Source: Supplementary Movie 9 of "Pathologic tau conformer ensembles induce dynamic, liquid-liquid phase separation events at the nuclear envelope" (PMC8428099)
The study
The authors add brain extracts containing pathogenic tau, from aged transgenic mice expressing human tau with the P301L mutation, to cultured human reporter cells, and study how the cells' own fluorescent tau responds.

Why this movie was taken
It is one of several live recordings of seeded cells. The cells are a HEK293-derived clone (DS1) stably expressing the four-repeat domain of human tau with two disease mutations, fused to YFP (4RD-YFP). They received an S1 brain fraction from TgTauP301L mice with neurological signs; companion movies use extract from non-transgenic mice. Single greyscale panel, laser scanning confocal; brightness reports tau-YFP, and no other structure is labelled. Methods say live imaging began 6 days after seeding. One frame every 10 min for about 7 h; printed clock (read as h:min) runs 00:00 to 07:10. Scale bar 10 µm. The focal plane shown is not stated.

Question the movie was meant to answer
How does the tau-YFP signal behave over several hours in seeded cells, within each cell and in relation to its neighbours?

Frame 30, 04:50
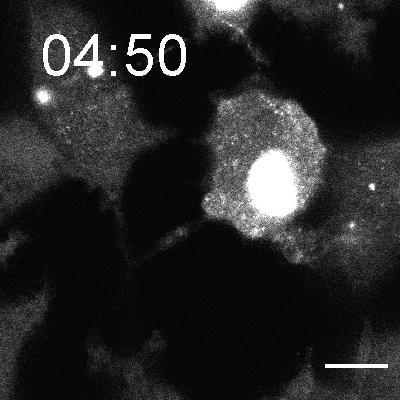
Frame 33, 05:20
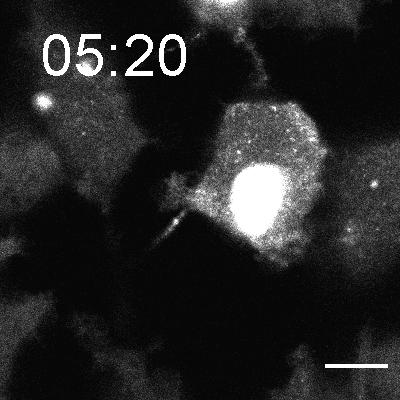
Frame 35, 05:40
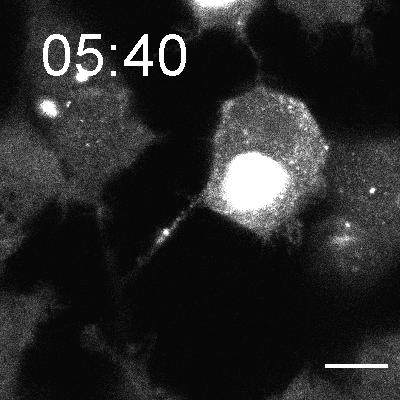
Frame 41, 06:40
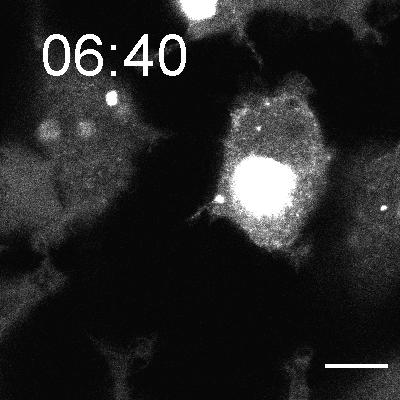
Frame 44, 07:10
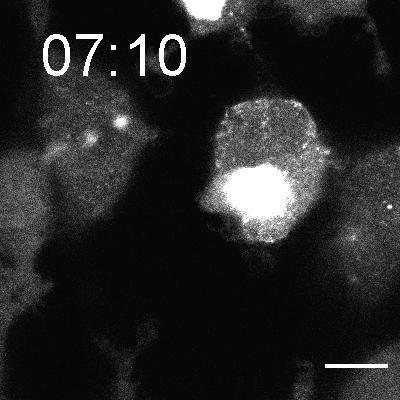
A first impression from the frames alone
A strand that loses its outer anchor is reeled into the central cell, carrying a bright tau-YFP bead. Seen: at 06:00 the strand still ends on the thin bridge. The notes place its release and the loss of the bridge by 06:10. At 06:20-06:40 a free, shortening tail follows the bead, which reaches the cell's taper at 06:30 and lies inside its outline at 06:40. Strand and bead are gone at 06:50. Inference: if any of the strand's membrane or cargo came from the neighbours, breakage and recoil would hand a concentrated tau package to one partner, unlike cargo moving along an intact nanotube. Equally possible: the strand is a retraction fibre of the central cell, so the tau was always its own.

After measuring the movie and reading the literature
Loose cell strand retracts with its tau bead
In a single event, a thin strand that had been touching a neighbouring cell's process comes free and is slowly pulled back into one cell over about 40 minutes, taking a bright tau bead with it, but the movie cannot show whose tau it was.

The tests that would settle whose tau this is (two-colour cells, a membrane dye, the z-stack) cannot be run on this movie. What follows rests on one event.

The event itself is real. At 06:00 a beaded strand runs from the central cell to a thin process between two other cells. At 06:10 its outer end hangs free. Over the next frames the bead moves 2.8, 1.9, 1.9 and 2.5 µm toward the cell. The tail stays near 11 µm, then shortens to 6.8 µm. The bead lies inside the outline, in projection, at 06:30-06:40, and bead and strand are gone at 06:50.

Two details of the first reading need changing. A blurred remnant of the anchor process remains slightly above background until about 06:30, and it had faded and returned earlier with focus, so its break is not shown. 'Recoil' is also unsupported: the speed, 0.19-0.28 µm/min, is close to the 0.18 µm/min of a bead in Supplementary Movie 4 that travels with its tube still visible behind it.

I favour a protrusion of the central cell taking back its own aggregate, at about 60%. In 19 usable frames before release, the strand is brighter at its weakest point on the cell side in 15 and weighted toward the cell in 16; signal is continuous to the cell in 17 and to the bridge in only 10. This is inference from brightness. Frames 13-14 go the other way, the earliest bulge lies near the lower process, and fluorescence per length does not separate strand from bridge. Ordinary transport of the bead may contribute.

There is no clear repeat in 5 companion movies. Movie 8 has one ambiguous fragmenting strand. Movies 4 and 7 show beads entering cells along strands still visible behind them. The Movie 6 control is too crowded to test release, and Movie 11 shows no comparable strand.

The source paper prints this bead at 06:20 and 06:40 in Supplementary Figure 1b under a caption of 'cell-to-cell movements'. The free outer end is visible there but is not mentioned in the passages read. Supplementary Figure 2 does not show this strand. The useful point is a caution limited to these two panels: in the plane shown no second cell is attached, so they do not by themselves show tau passing between cells. Withdrawal and fragility of nanotubes are known, as is tau inside them. This is a new case of a known kind.

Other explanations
1. An open nanotube breaks at its far end and the central cell keeps neighbour-derived tau: about 15%. For: authors label this strand TNT; the bulge starts near the lower process; frames 13-14 are brighter on the bridge side; signal reaches the bridge in 10 of 19 frames. Against: no donor label, and no cytoplasmic continuity shown.
2. The bead is transported along the strand and release is incidental: about 20%. For: two inward steps precede or span frame 37, and the bead in Movie 4 covers about 18 µm in 100 min (0.18 µm/min) with the tube still visible behind it. Against: bead and tip move in together at 37-38 and the tail then shortens. A mixture with withdrawal is likely.
3. Focus change imitates release, or the bead passes over or under the cell: about 5%. For: focus wanders and the bead is lost at 06:50, in glare or out of plane. Against: the strand stays sharp and its end advances over four frames.

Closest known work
Nearest opened: PMC8428099 (the source), same movie and bead, presented as cell-to-cell movement. What is left as new is only the reading that the strand's far end is free while the bead enters (1 event).
PMC7869423 (passages read): nanotubes grow out of cells or are withdrawn; the generic behaviour is known, no tau case.
PMC5096005 (passages read): tau in nanotubes of CAD cells, formed by filopodia-like or 'kiss-and-run' mechanisms; no far-end release carrying a bead found in those passages.
PMC7721367 (passages read): RD-YFP tau aggregates transfer by contact and lie inside nanotubes; same reporter family, no retraction result in those passages.
PMC11648486 (passages read): nanotubes are fragile; in human embryonic kidney cells those between cells separating faster than 0.5 µm/min are highly unstable; no cargo fate.
PMC11257967 (passages read): protrusion tips cut off and handed to recipients, the opposite outcome.
PMC9950420 (abstract in search only): swellings on retraction fibres become migrasomes.

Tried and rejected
Strand versus bridge fluorescence per length as an ownership test: not diagnostic. Automatic tips in frames 35-37 ran onto the bridge. Path measurement: bridge fit failed in 6 of 25 frames, discarded; raw counts over all 25 were weaker (18 of 25 and 16 of 25). Elastic recoil: unsupported, speed close to Movie 4. Bridge snapping by 06:10: unsupported. Movie 8 as a repeat: strand ends unclear.

